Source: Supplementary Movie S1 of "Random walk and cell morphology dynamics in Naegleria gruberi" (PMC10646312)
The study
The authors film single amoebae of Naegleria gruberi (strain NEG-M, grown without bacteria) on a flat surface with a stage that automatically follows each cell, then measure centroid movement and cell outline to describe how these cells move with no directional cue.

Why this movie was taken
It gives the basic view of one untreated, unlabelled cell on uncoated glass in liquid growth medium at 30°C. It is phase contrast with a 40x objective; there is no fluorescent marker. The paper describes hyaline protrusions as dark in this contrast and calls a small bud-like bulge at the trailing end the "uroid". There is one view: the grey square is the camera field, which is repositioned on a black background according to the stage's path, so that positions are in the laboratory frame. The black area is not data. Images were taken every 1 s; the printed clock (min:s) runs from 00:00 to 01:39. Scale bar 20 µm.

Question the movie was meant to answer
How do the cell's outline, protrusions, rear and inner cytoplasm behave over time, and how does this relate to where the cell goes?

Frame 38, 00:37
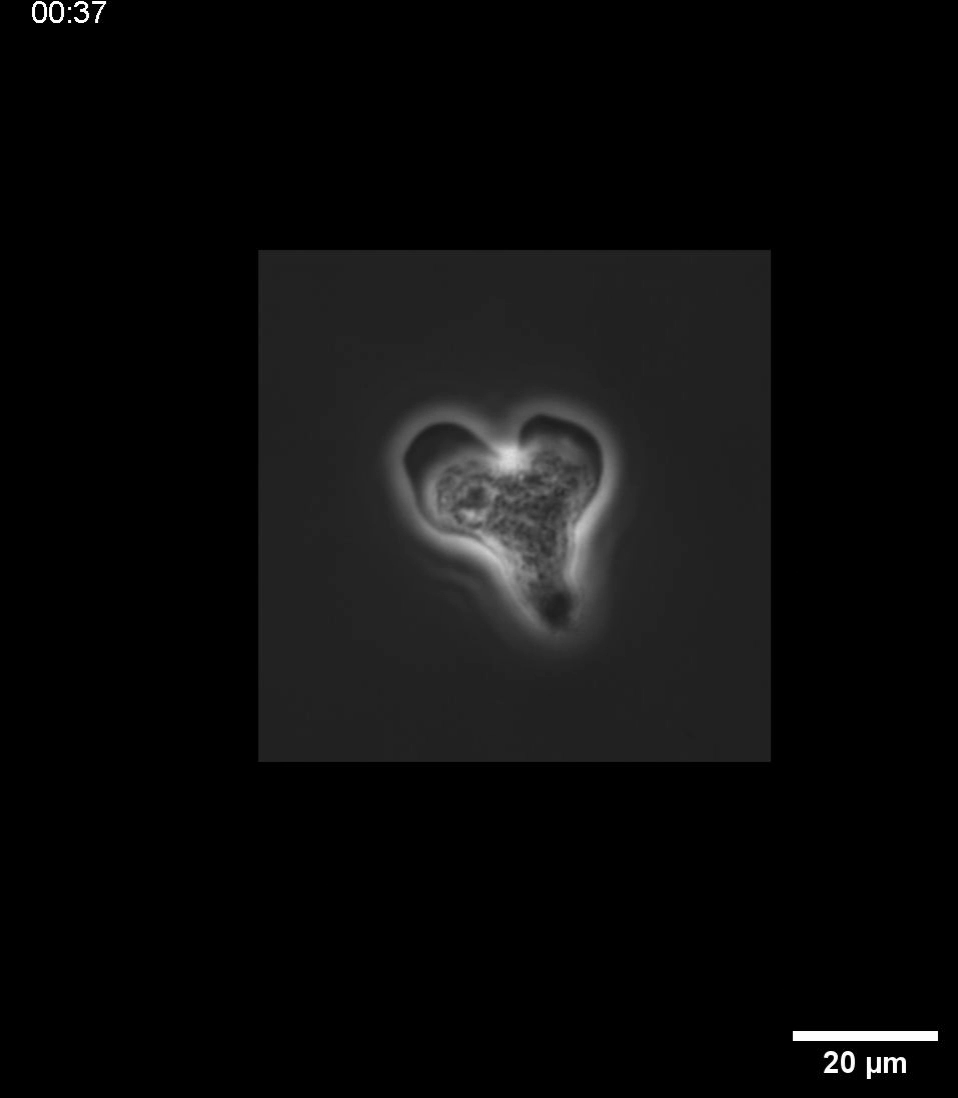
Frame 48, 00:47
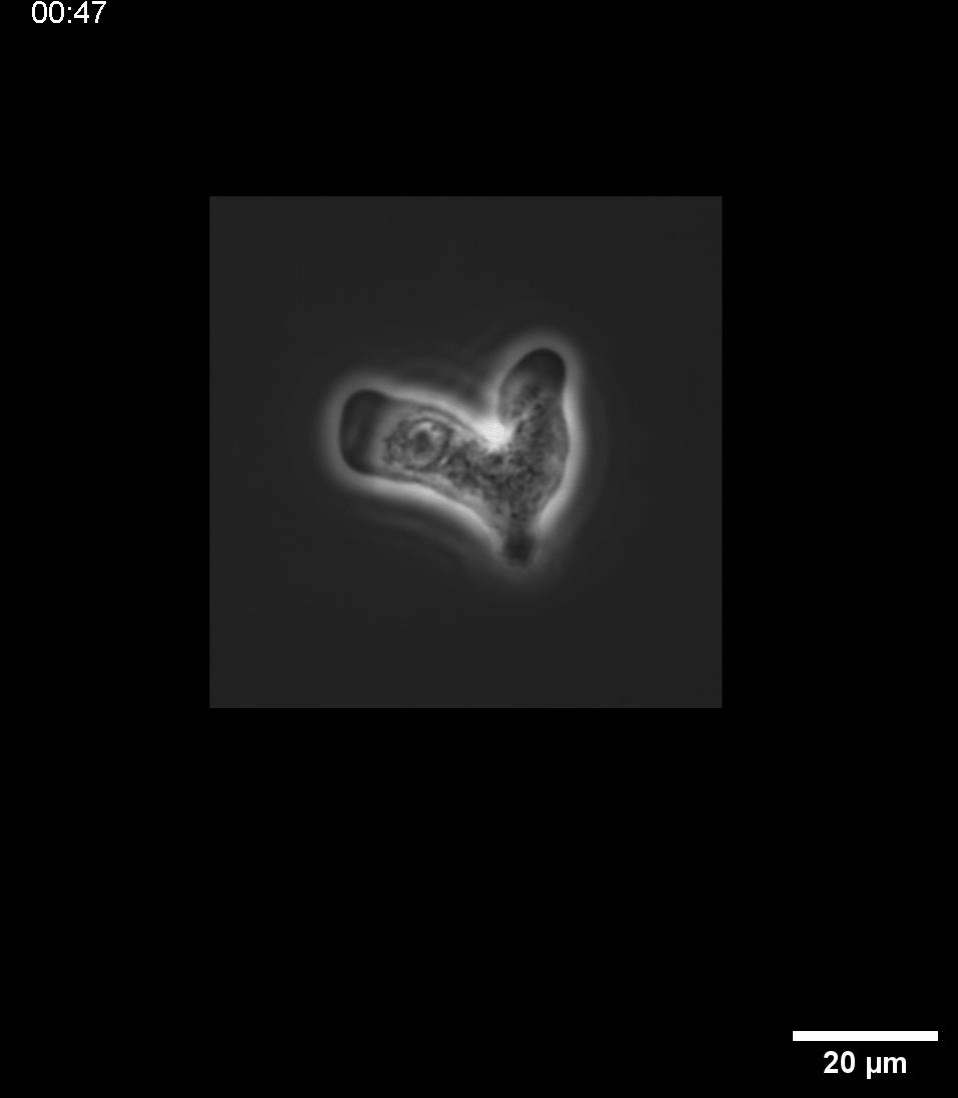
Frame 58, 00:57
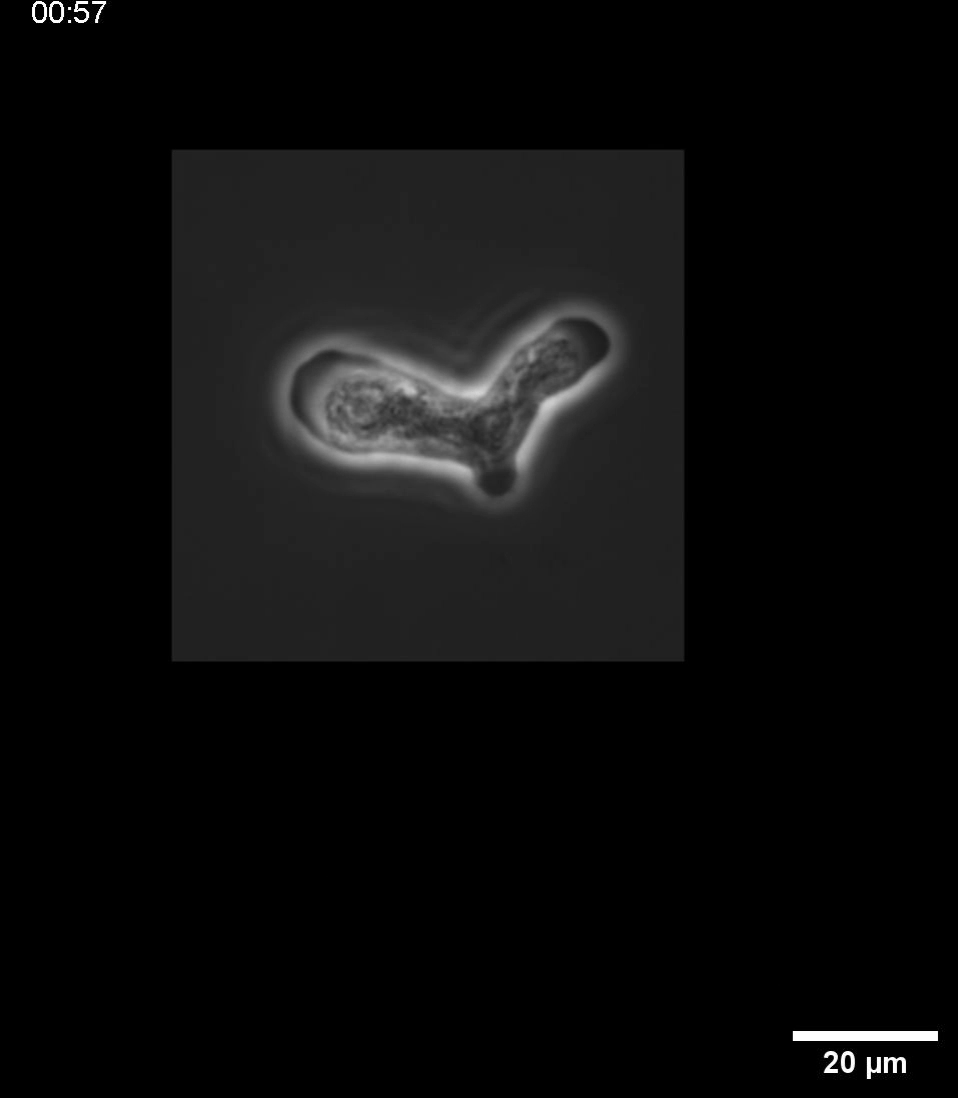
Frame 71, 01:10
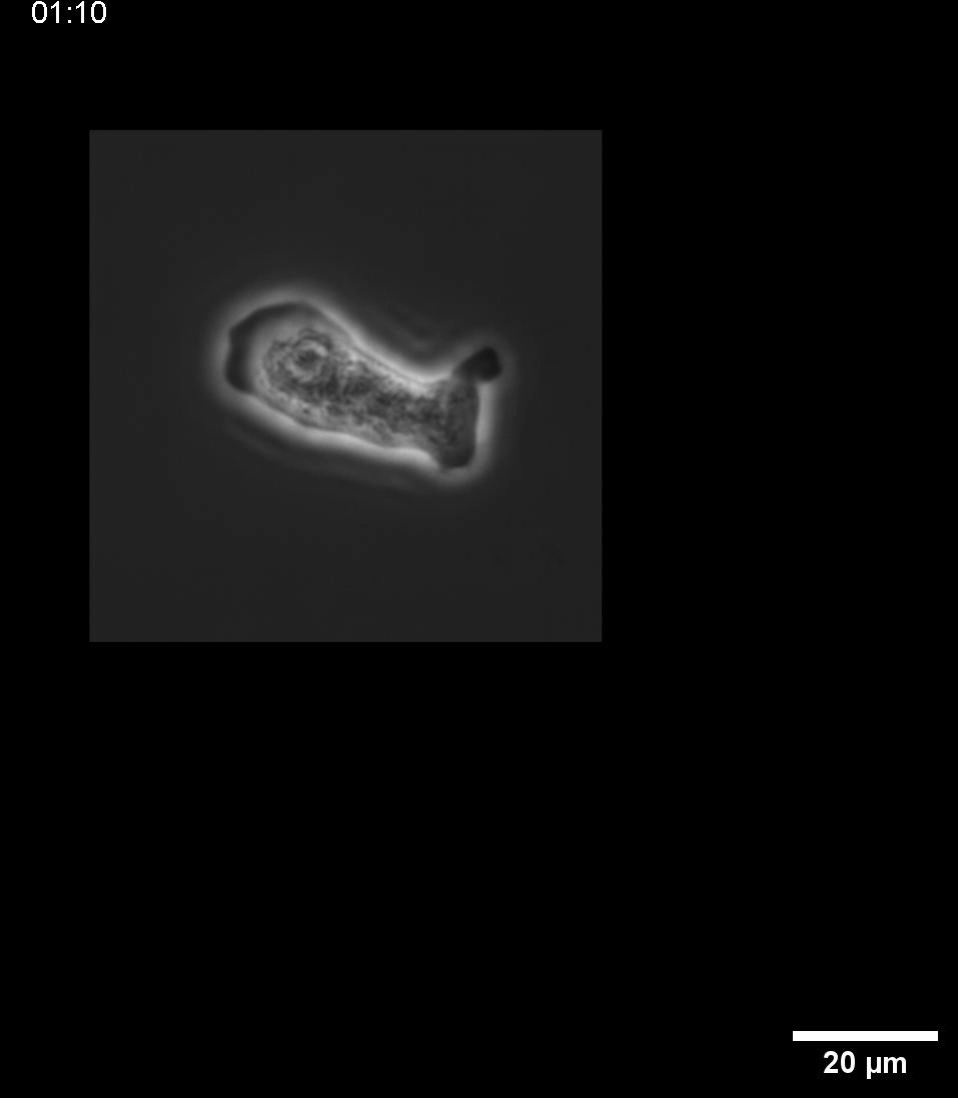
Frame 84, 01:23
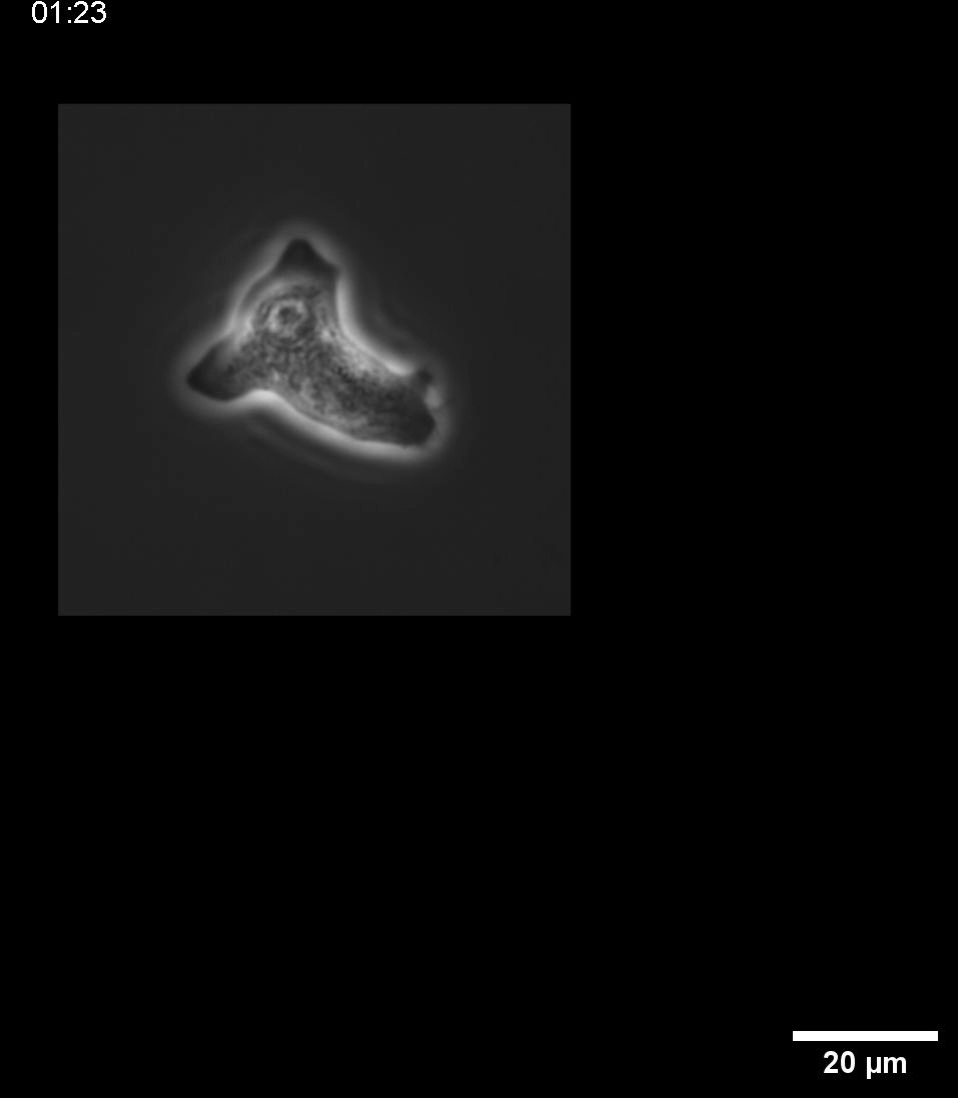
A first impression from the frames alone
The probable nucleus lies in or near the future winning front before the rival fails, in both long contests. Seen: the ring with a dark centre is already toward the older lobe by about frame 29. It moves into that arm by frame 48, while both tips still advance and the rival is the faster one, and that arm survives at frame 71. In the second contest it sits nearer the horn that later wins (frames 80-85), again before the other horn withdraws. It travels just behind the clear cap, ahead of most granules. Inference: the nucleus, or the bulk cytoplasm and cytoskeleton around it, may bias the choice, or it may simply ride with the larger flow. Interphase Naegleria lack cytoplasmic microtubules, so a nucleus-forward position would need actin or flow to explain it. Two contests in one cell could agree by chance.

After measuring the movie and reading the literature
Nucleus in a front does not ensure victory
Across five contests between rival protrusions in three crawling Naegleria amoebae, the presumed nucleus was on the winning side in three and on the losing side in two, so its position is not a reliable predictor of which protrusion wins.

The presumed nucleus was on the winning side in 3 of 5 contests and on the losing side in 2 of 5, in three cells. The tests that would settle cause (DNA label, moving or removing the nucleus, blinded scoring of many splits) cannot be run on these files, and streaming was not measured.

What the reader saw is real. In Movie S1 a ring with a dark centre, probably the nucleus, can be followed in most later frames. In the Y-shaped stage it lies left of the line from front notch to tail in all 22 sampled frames, although by distance to the tips it is neutral at frames 27 and 31 and clearly nearer the left tip only from 35 (12.1 against 17.8 µm). The right arm extends until about frame 60 and collapses after 65. In the two-horn stage it is nearer the top horn, 9.5 against 15.0 µm at frame 79, while the other horn advances until about 89; the movie ends as that horn begins to withdraw.

The suggested meaning does not hold as a rule. First, in the Y-shaped stage the left side also has more projected area in all 22 frames (396 against 236 µm2 at frame 27), so nucleus and bulk cannot be separated. Second, in the opening seconds of S1 the nucleus is 10-13 µm from the lower lobe and 20-21 µm from the upper, yet the upper side becomes the front. This case is soft, because the lower lobe merges into a fan.

Third, Movie S5 (Fig. 2C) is a clear counterexample if its ring is the nucleus. The ring enters the lower arm, stays behind its dark cap while both ends stall, and is left at the rear when that arm becomes the tail. It is nearer the losing tip in 13 of 13 sampled frames. Area does not do much better: it favours the eventual loser until about frame 42 and the winner only from 54, shortly before the loser withdraws. So I do not claim that area decides.

Movie S4 gives one agreement by eye (frames 30-36) and one undecided case with the nucleus at the junction. The other three movies could not be scored.

The passages of the paper that I read do not discuss nuclear position; they report streaming into extending and out of retracting protrusions, which could carry a nucleus. That is inference. The nearest paper opened shows that Amoeba proteus without a nucleus moves normally on flat surfaces. What is left as new is small: arm-by-arm scoring in Naegleria, and one cell in which the nucleus-bearing arm lost. Figs 3-8 and the supplement's pictures were not opened.

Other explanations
(a) Nucleus, or something tied to it, biases the choice: agrees in 3 of 5 contests (S1 contests 1, 2; S4 frames 30-36), disagrees in 2 of 5. A strict rule is excluded by S5 if the ring is the nucleus; a weak bias cannot be tested with five contests. About 15%.
(b) Chance agreement: 3 with and 2 against is what a coin would give; two of two is expected one time in four. Cannot be separated from carriage by flow; about 20% as a full account with no carriage.
(c) The ring is a vacuole or food body: about 5% for S1, about 10% for S5. There it is a bright disc at frames 48-60, unclear near frame 22, and placed only to about 10 px at frame 30; a second dark spot in mid-body is visible at frames 48-52. A ring before and after, and continuity at frames 35-83, argue for one object.
(d) Repositioning, drift or splicing: unlikely for distances, which are measured within each camera field; no splice was noticed by eye, but no splice test was run.

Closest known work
NEAREST OPENED: PMC6841717 (passages): enucleated Amoeba proteus on flat surfaces make pseudopods and show no significant trajectory difference from intact cells. Same: amoeba on 2D without cues, a direct test of whether a nucleus is needed. Differs: another species, no arm-by-arm scoring. Left as new: only the scoring of nuclear side against outcome in Naegleria, 5 contests in 3 cells.
PMC9179490 (passages): in directed Dictyostelium the nucleus is oriented toward the expanding front with the centrosome behind; it cites earlier work in which the centrosome reorients about 12 s after a new pseudopod and does not determine direction. Differs: directed migration, a centrosome.
PMC13598255 (passages): N. gruberi in channels; nuclear deformation in 4 µm channels, Renkawitz 2019 cited; no nucleus-versus-branch scoring in the passages found.
Not opened: Renkawitz 2019, Nature (PMC7217284, unavailable; known from title, citations and general knowledge), forward nucleus used by leukocytes to choose the path of least resistance; PMC7265309 (abstract), dendritic cells retract protrusions remote from the microtubule organizing centre; PMC12088397 (abstract), pseudopods competing for finite actin.

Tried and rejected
A first segmentation by halo peeling failed on overlay and was discarded; a watershed on the halo ridge worked. S4's second contest (frames 48-66) has the nucleus at the junction and was not scored. S4 before about frame 30 was not scored because the nucleus could not be told from other round bodies; S4 frames 9, 10 and 14 segmented only in part. S3 and S6 were enlarged (crops failed from S6 frame 93 and S3 frame 91) but no two-arm contest with a trackable nucleus was found. In S1 frames 15-24 a second rival bulge fails while the nucleus is ambiguous: not scored. Tip snapping slides 1-3 µm, so speeds are not quoted; the reader's claim that the rival is faster was not tested separately. 'Area predicts the winner' was considered as a general rule and rejected: S5 favours the loser until about frame 42.

